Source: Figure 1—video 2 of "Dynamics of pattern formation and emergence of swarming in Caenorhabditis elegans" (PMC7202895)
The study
The authors put thousands of C. elegans together on bacterial food on agar plates, film their collective behaviour, and test how oxygen, bacteria and animal density affect it, using experiments and a mathematical model.

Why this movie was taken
It is a test of the oxygen supply to a swarm from the air above. A cover glass is placed on a swarm to block oxygen from entering from the top; the wet agar surface may also supply oxygen from the sides. The view is a single greyscale panel with no fluorescent marker; worms appear dark on a lighter background. The thin vertical line left of centre is probably the edge of the glass, with the covered area probably to its right, but neither is labelled. The strain is not stated for this movie. The printed clock (read as h:min:s, as in the paper's other videos) runs from 00:00:00 to 00:10:29. No scale bar is shown.

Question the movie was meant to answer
Does the arrangement or movement of the animals change after a cover glass is placed over the swarm, and if so, where and when?

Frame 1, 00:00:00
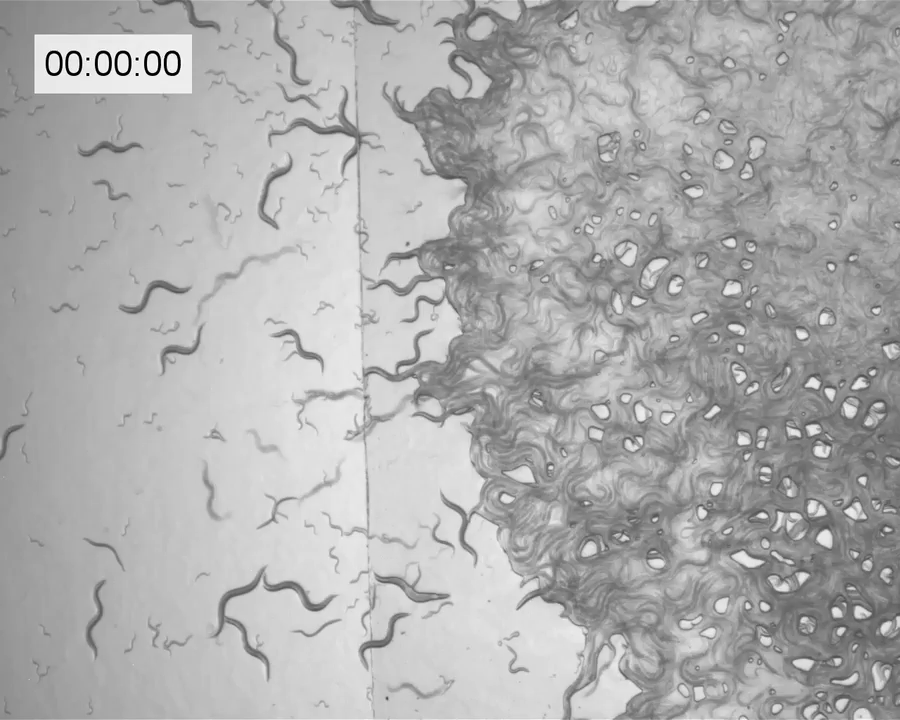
This system is a feeding swarm of *C. elegans*: thousands of animals that share, and probably jointly deplete, the oxygen around them. A worm has no lungs or circulating blood; oxygen diffuses in through its cuticle from the air and the moist film it crawls in. In other work, the neurons URX, AQR and PQR drive avoidance of atmospheric (21%) oxygen, strongly in *npr-1* mutants but weakly in the laboratory strain N2 (PMC9249223), and animals change speed with oxygen. Because worms and bacteria both respire, crowding can lower local oxygen, which can make animals slow down and gather further. That feedback depends on resupply from above, which the glass should cut off, leaving diffusion from the sides and agar.

At clock zero the swarm is a continuous mat of overlapping, curved bodies, pierced by many small worm-free gaps, especially deeper inside. Its margin is ragged, with adults projecting singly and in bundles toward the probable glass edge. Beyond it, scattered adults and many small larvae lie on open agar, so the population is of mixed age and not every animal has joined.

The glass seems to be already in place, so there is no uncovered baseline, and one frame cannot show speed. If oxygen becomes limiting, I would expect the interior, farthest from side supply, to respond differently from the margin.

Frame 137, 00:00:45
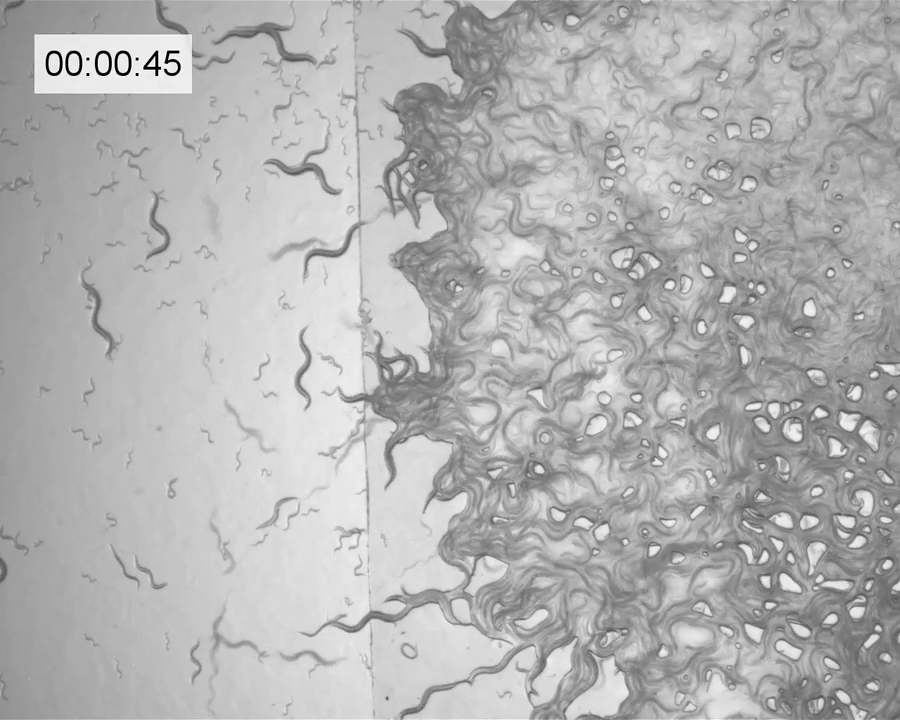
The covered swarm is spreading toward the probable glass edge, where side oxygen should be most available. Its front advances by up to about an adult body length, mostly along the initially recessed flank. The animals move out in cohesive groups: aligned adults pack into a tapering bundle that reaches the edge by about 30 to 37 s, then partly splays. Elsewhere adults link into thin strands, one crossing the line, though some of these may be outside worms joining.

Deeper in, worm-free gaps keep opening, closing and shifting, so those animals remain motile; no arrest is visible.

The outward bias fits aerotaxis. Oxygen takes minutes to diffuse a millimetre through water, so respiration probably depletes the interior faster than the edge can resupply it, making the margin a better place to be. Water-film capillarity could hold the bundles together. Without an uncovered front for comparison, ordinary swarm advance toward food remains possible.

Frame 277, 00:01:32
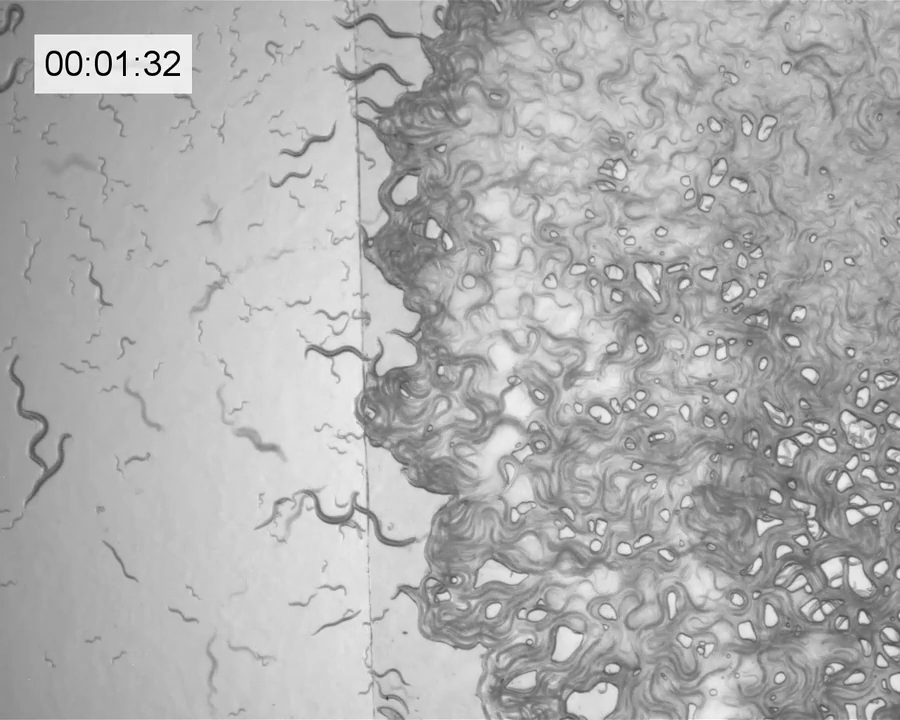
The swarm's margin is massing against the probable glass edge and largely stopping there. The leading bundle, already at the edge, packs into a rounded lobe of curled adults by about 1:09 and stays there to 1:32 without spilling across as a mass. A neighbouring lobe also reaches the line, while recessed flanks fill in. Near the lower margin, the thin strands break up by about 1:09, and broader lobes then advance there.

Behind this dense rim the mat thins into pale patches, suggesting that animals are moving outward faster than they are replaced from deeper in. Interior gaps still shift, so I see no arrest.

Stopping at the edge fits aerotaxis to intermediate oxygen: animals leave the depleted interior but probably slow or turn where oxygen approaches 21%. The liquid meniscus along the glass could also hold them mechanically. A few individuals do straddle the line, so it is not an absolute barrier.

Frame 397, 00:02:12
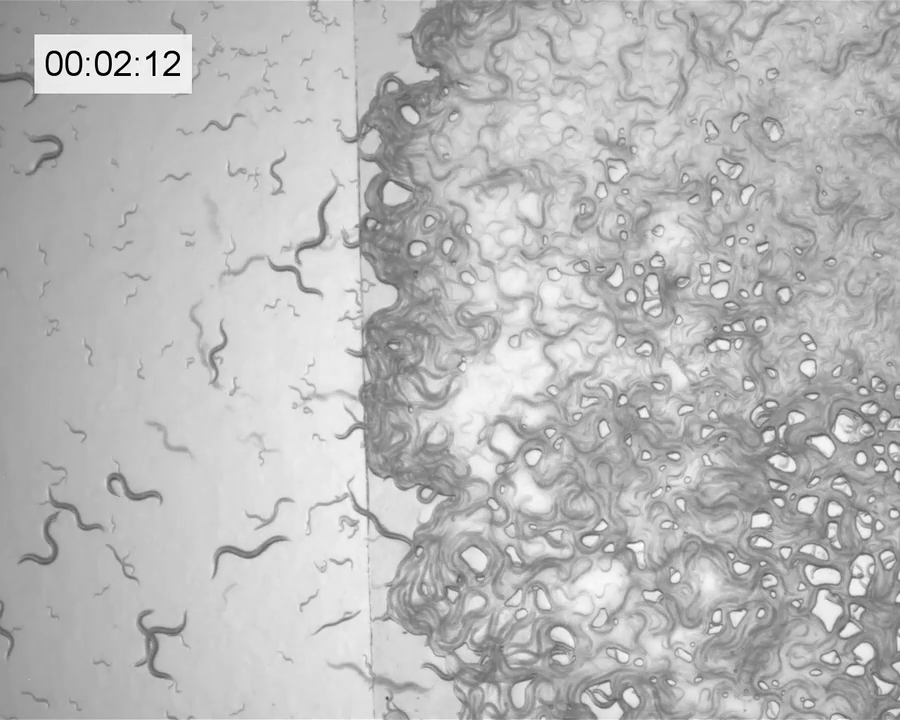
The swarm's margin is joining into a nearly continuous dense band along the probable glass edge, while the zone behind it empties. Two neighbouring lobes merge as the notch between them closes between about 1:45 and 2:05. The lobe below advances by less than half an adult length and still falls short of the edge. Behind the band, separate pale patches grow and fuse into a thinned zone, which supports the earlier reading that animals leave it faster than they are replaced.

A likely cause is a steep side-fed oxygen gradient: animals near the edge can sense and climb it, but the rim consumes much of the incoming oxygen, so those deeper probably get little directional cue. The pale zone lacks the crisp outlines of the interior gaps, so it is probably liquid-filled, whereas some gaps may be trapped air that supplies oxygen locally.

Interior animals still shift. Adults on open agar change position and look slightly more numerous, but I cannot tell escapees from arrivals.

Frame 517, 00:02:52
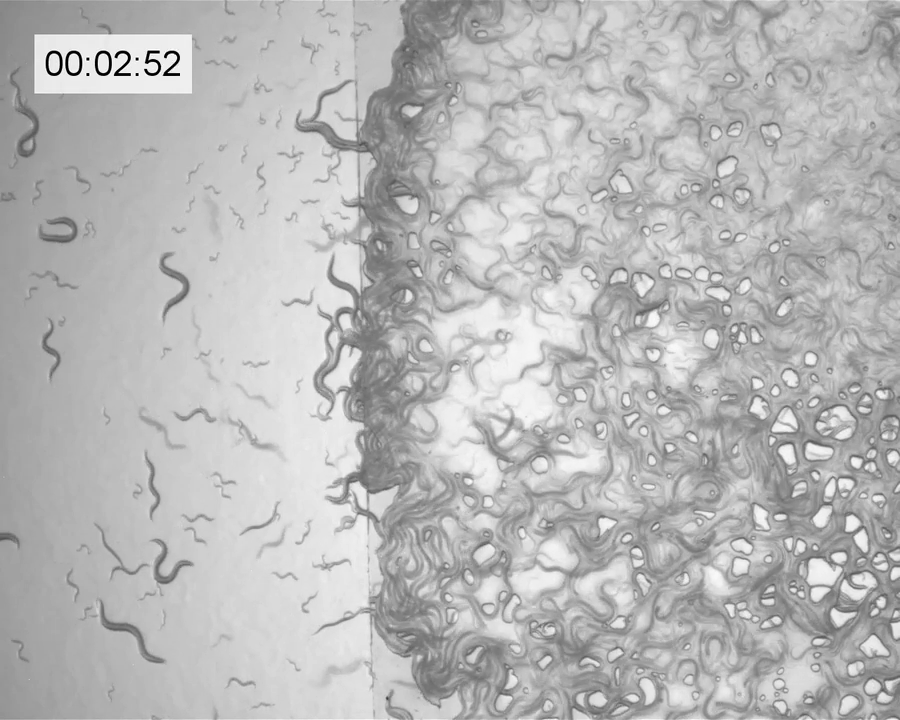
The swarm's margin is tightening into a narrower, denser rim along the probable glass edge, and some of its animals now reach past it. The lower lobe, which had fallen short, advances to the line by about 2:45 to 2:52, and the recess near the upper margin largely fills. Around the middle of the rim, a tuft of adults builds up outside from about 2:25, mostly still touching the mass. At least some may be adults from open agar joining, since two were close by at 2:12.

Behind the rim, the thinned zone widens until single worms are distinguishable. Around 2:32 to 2:38 several stretch across it toward the edge, which fits outward migration, although most worms there still shift back and forth and any net outward drift is small.

The tuft weakens a strict meniscus barrier. Probably animals extend into fresh air while the water film, neighbours or aversion to 21% oxygen keeps them near the rim. Deeper in, gaps still rearrange and worms keep shifting. That does not show that oxygen is still plentiful: in other work most *C. elegans* stopped moving only after hours in anaerobic conditions (PMC5951539).

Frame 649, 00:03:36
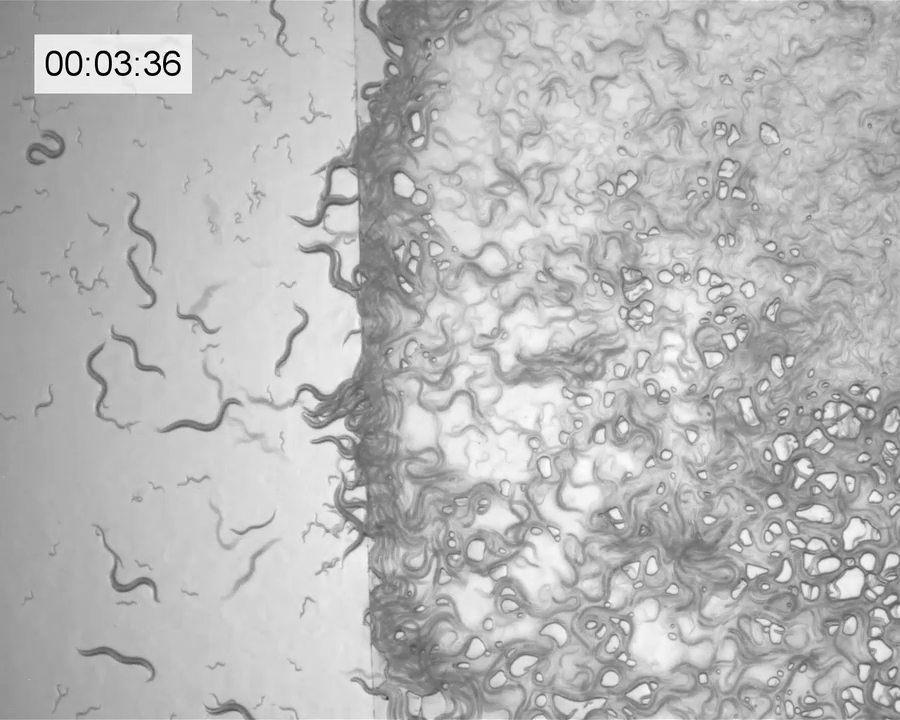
The swarm has turned its margin into a straight, almost unbroken wall along the probable glass edge, and animals now reach out along most of its length. Adults fill the last recesses near the upper and lower margins. Around the middle, a fan of near-parallel adults protrudes with tails or heads still anchored in the rim; its members change from moment to moment, so this looks like repeated probing rather than a stable outgrowth. Probably bodies span the oxygen gradient, held by the water film and by avoidance of 21% oxygen. Adults on open agar look more numerous; some may have left the rim, such as one beside the lower margin that projects until about 3:21 and lies free nearby at 3:28.

Inside, pale patches appear deeper, while remaining animals gather into aligned cords and a dark converging knot from about 3:06. Depletion may be spreading inward as worms coalesce, through contact or capillarity. They still change position, so there is no arrest.

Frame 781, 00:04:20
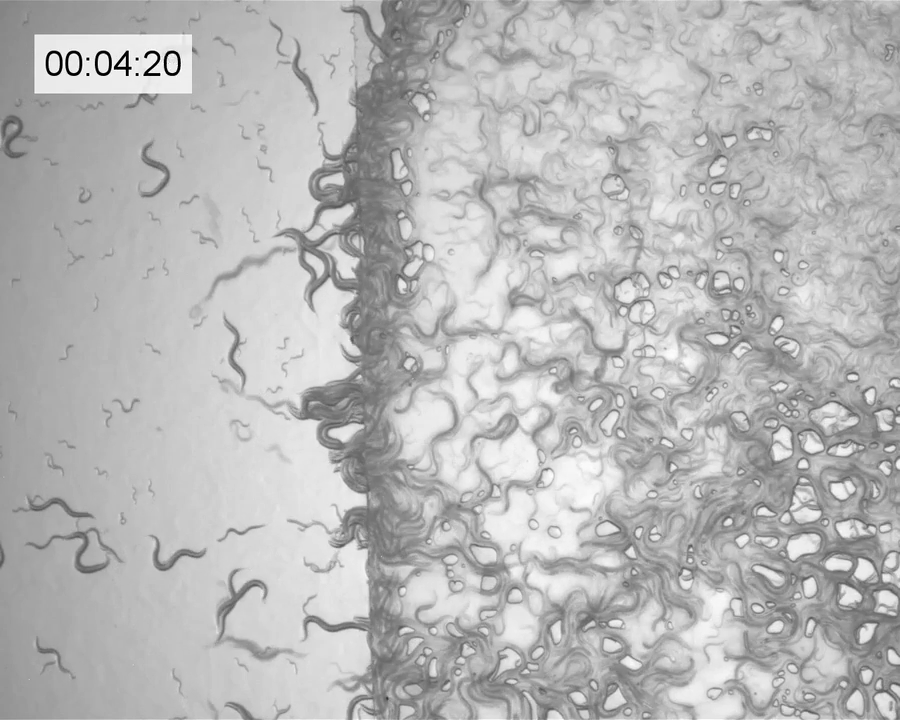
The swarm is still draining toward the probable glass edge, and its rim now feeds compact clumps just outside. The middle fan, splayed at about 3:44, folds into a tight bundle by 4:05 and holds to 4:20. Nearer the upper margin, adults curl back on themselves and tangle into a second clump. Folding back fits animals reversing or turning as they meet near-atmospheric oxygen, though contact and the water film could also gather them. Near the lower margin the rim loosens, so accumulation is uneven.

Behind it, pale patches fuse into a broad clearing crossed by single worms. Two small sharp-edged gaps stay almost fixed there from about 3:50 while worms move around them, which strengthens the reading of trapped air bubbles in a liquid film.

The inner cord and knot disperse by about 3:57, so they were transient gatherings rather than the lasting coalescence I suggested. Covered worms away from the rim keep shifting but are slowing: in 4 s they move roughly a third less than in the first 45 s, while rim animals keep their early pace. As the mat is thinning, crowding is an unlikely cause; falling oxygen is a plausible one.

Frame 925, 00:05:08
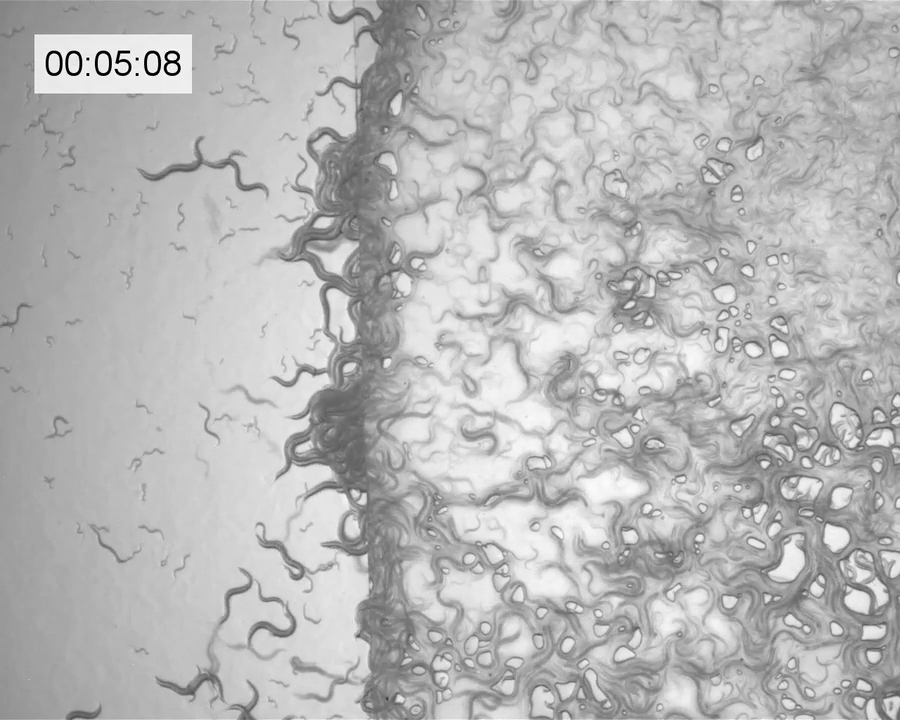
The swarm is moving part of its rim into the open, where adults gather into compact clumps instead of dispersing. The middle bundle thickens into a dense, probably multilayered dome by about 5:00. Just behind it the covered rim pales, so the dome is probably fed from there. The clump nearer the upper margin swells in parallel, while adults between the two keep looping out from the rim.

In other work, some strains aggregate at 21% oxygen, and packed, respiring bodies may lower the oxygen around them, although calculations suggest the drop inside an aggregate is shallow (PMC6522220). These clumps may thus make slightly lower oxygen just outside the glass, though water-film capillarity could also bind them. Near the lower margin the rim refills into a dense wall, so the loosening I noted was temporary.

Under the glass, thinning reaches farther inward and toward the upper margin, leaving more single worms distinguishable. Adults tangle around a cluster of deeper gaps by about 5:00, perhaps drawn to trapped air. Worms there still change posture and position, but slowly: those away from the rim stay slower than at the start, while the rim remains lively.

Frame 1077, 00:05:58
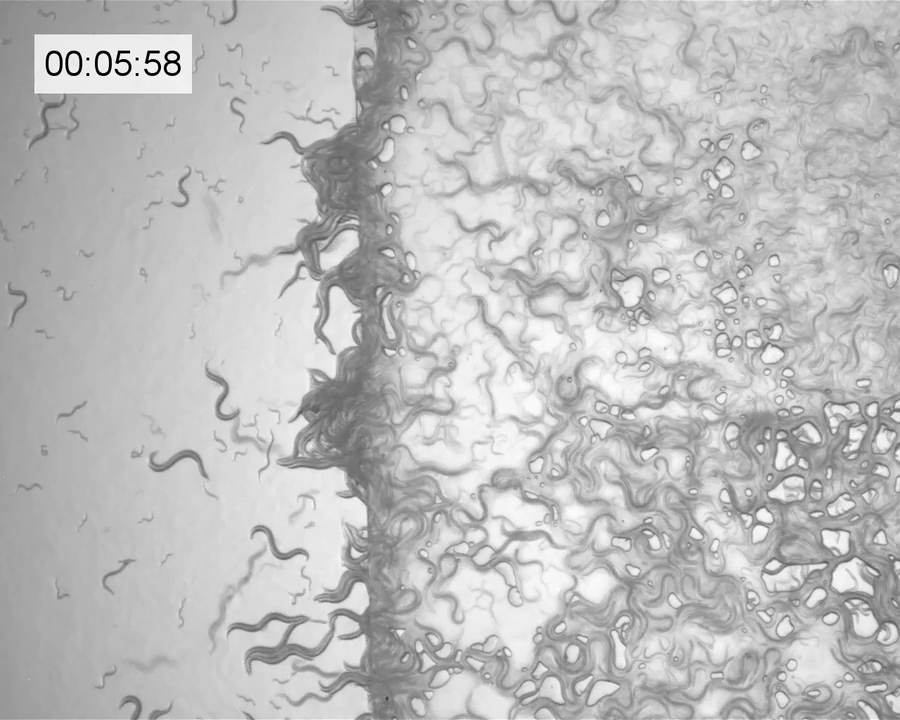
The swarm is carrying its evacuation toward the lower margin, where the gap-rich mat behind the rim breaks up into clearing and adults reach out past the probable glass edge. From about 5:16 several extend there, and by 5:58 some lie nearly parallel, pointing outward by up to about a body length, while the rim behind them loosens. This fits outward migration toward side oxygen, now using another stretch of edge.

The two outer clumps persist, so they are longer-lived than the earlier probing fans. The middle dome stays compact until about 5:41, then loosens as heads or tails spread from it; perhaps its members alternate between shared low oxygen and fresh air.

Deeper in, the tangle around the gap cluster loosens by 5:50, so any attraction to that air was temporary. Farther inside, a dense network with many sharp gaps meets thinner mat along a nearly straight boundary, already sharp by about 5:23, possibly the limit of a liquid or air film under the glass. Worms on both sides still move, though less than at the start.

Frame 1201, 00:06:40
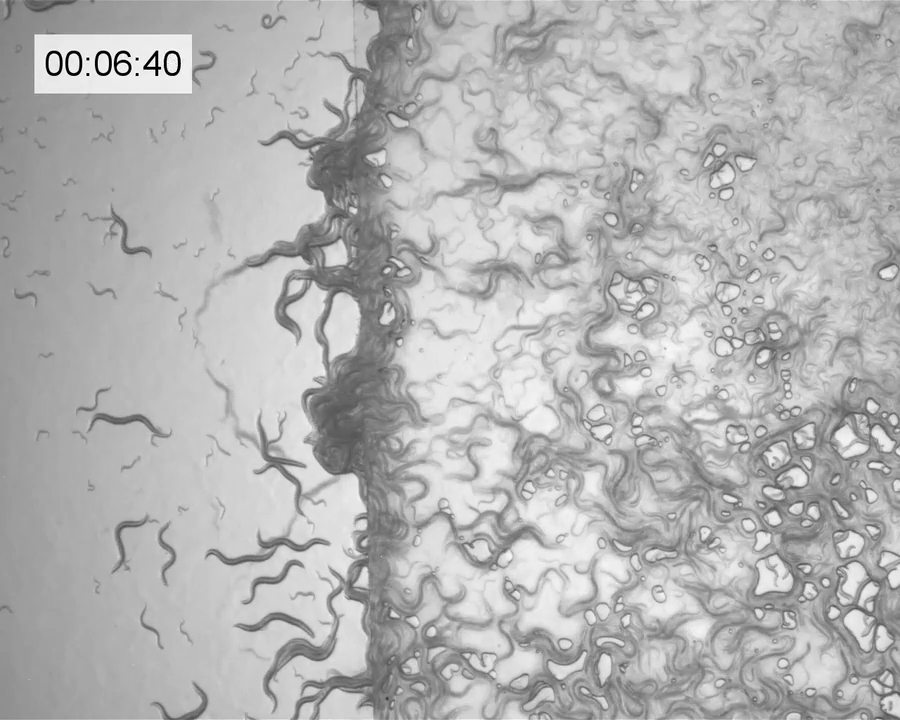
The swarm is still losing animals through its lower margin, and here some now break contact with the rim. Adults keep stretching outward until about 6:33, and by 6:40 several lie free on open agar, within about a body length of the edge and still roughly parallel. Escape from low oxygen probably now outweighs avoidance of 21% for these animals, though I cannot exclude some arrivals.

The middle dome reverses its loosening: adults that were spreading pull in or leave, and it is rounded and tightly packed from about 6:18. Such tightening fits the idea of shared low oxygen, but capillarity would round a wet clump too.

Behind the rim the clearing reaches deeper into the lower mat, and its worms have clearly slowed: in 4 s they move less than half as far as in the first two minutes, whereas rim animals move almost as much as before. A few adults stay wrapped around one small gap cluster throughout, as expected if trapped air holds them by surface tension or supplies oxygen. Farther inside, the dense network keeps its boundary at the same place while gaps and worms rearrange along it, so whatever limits it is lasting. The slowing fits lowered oxygen, but fast animals leaving first could contribute.

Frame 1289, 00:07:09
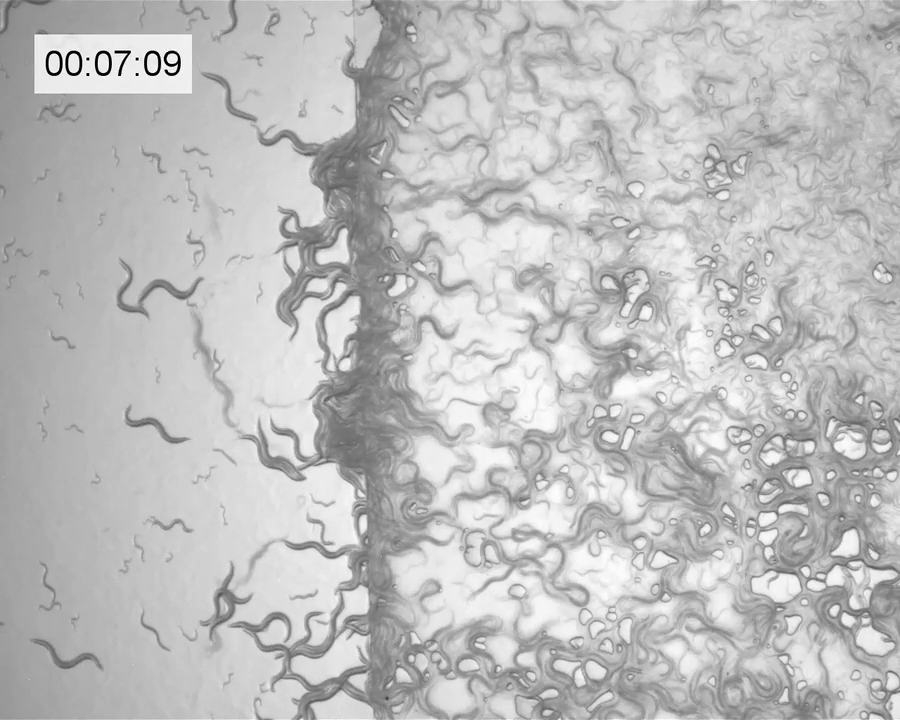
The swarm is reorganising its exits: the middle dome shrinks outside the glass while its covered base grows. From about 6:45 adults trail inward from that base in a brush, and by 7:09 the dome is flatter. This is probably a mix of members backing under the glass and new arrivals queueing behind, and heads cannot be told from tails here. The dome's tightening was therefore brief, so a stable, self-made oxygen refuge looks less likely.

Near the lower margin, the free adults do not simply disperse. Several gather into a small knot by 6:54 to 7:00, and others link in branching strands to the rim by 7:09. This weakens my reading that escape had overcome avoidance of 21% oxygen; contact, the water film or that avoidance may hold them nearby. A few adults still roam farther out.

Under the glass, the lower mat keeps thinning into clearings crossed by single worms. Deeper, adults curl into a tight whorl among the gaps by 7:04 to 7:09, still moving.

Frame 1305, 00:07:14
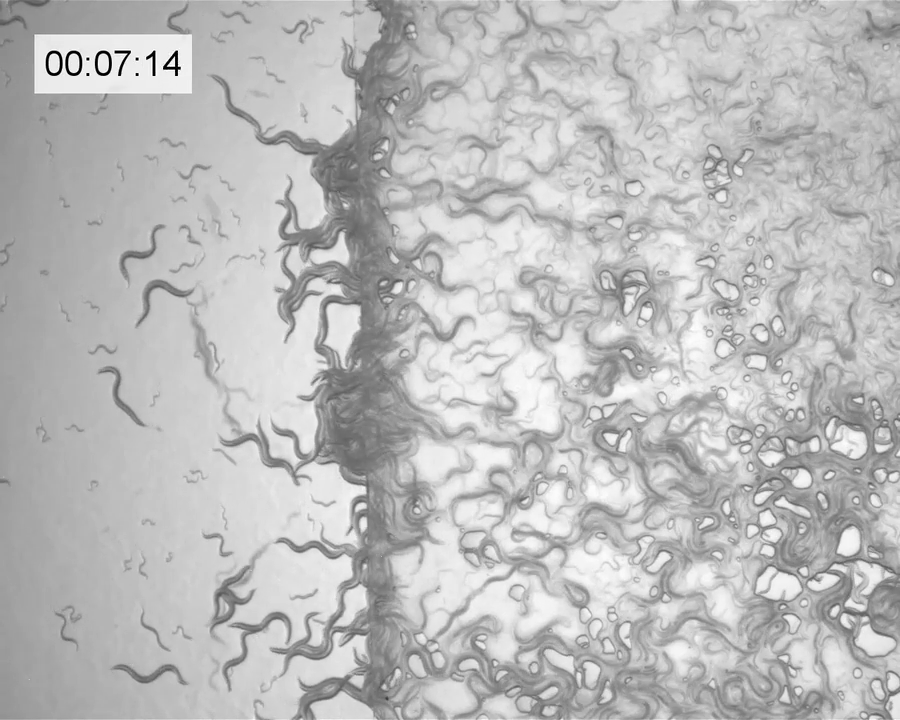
Over these five seconds the swarm keeps its layout, but its animals differ sharply in how far they travel. Near the lower margin, a free adult crawls about a body length back toward the rim, an ordinary pace for a healthy adult, and two others farther up drift apart. Those tethered to the rim mostly bend in place, though one looped adult swings partly clear of its strand. The swarm's shape therefore probably holds through contact, wet-film adhesion and sensory choice rather than muscle failure. The returning adult fits avoidance of 21% oxygen or attraction to the group, but one path could be chance.

The middle dome stays dense, with a few ends poking out and its base still trailing inward, so the queue behind it has not cleared. In the clearing, an adult straightens and advances toward the rim, continuing outward migration. Just behind the rim, adults remain coiled around a small gap. Deeper, the whorl loosens as nearby gaps rearrange, so it was not a sign of arrest.

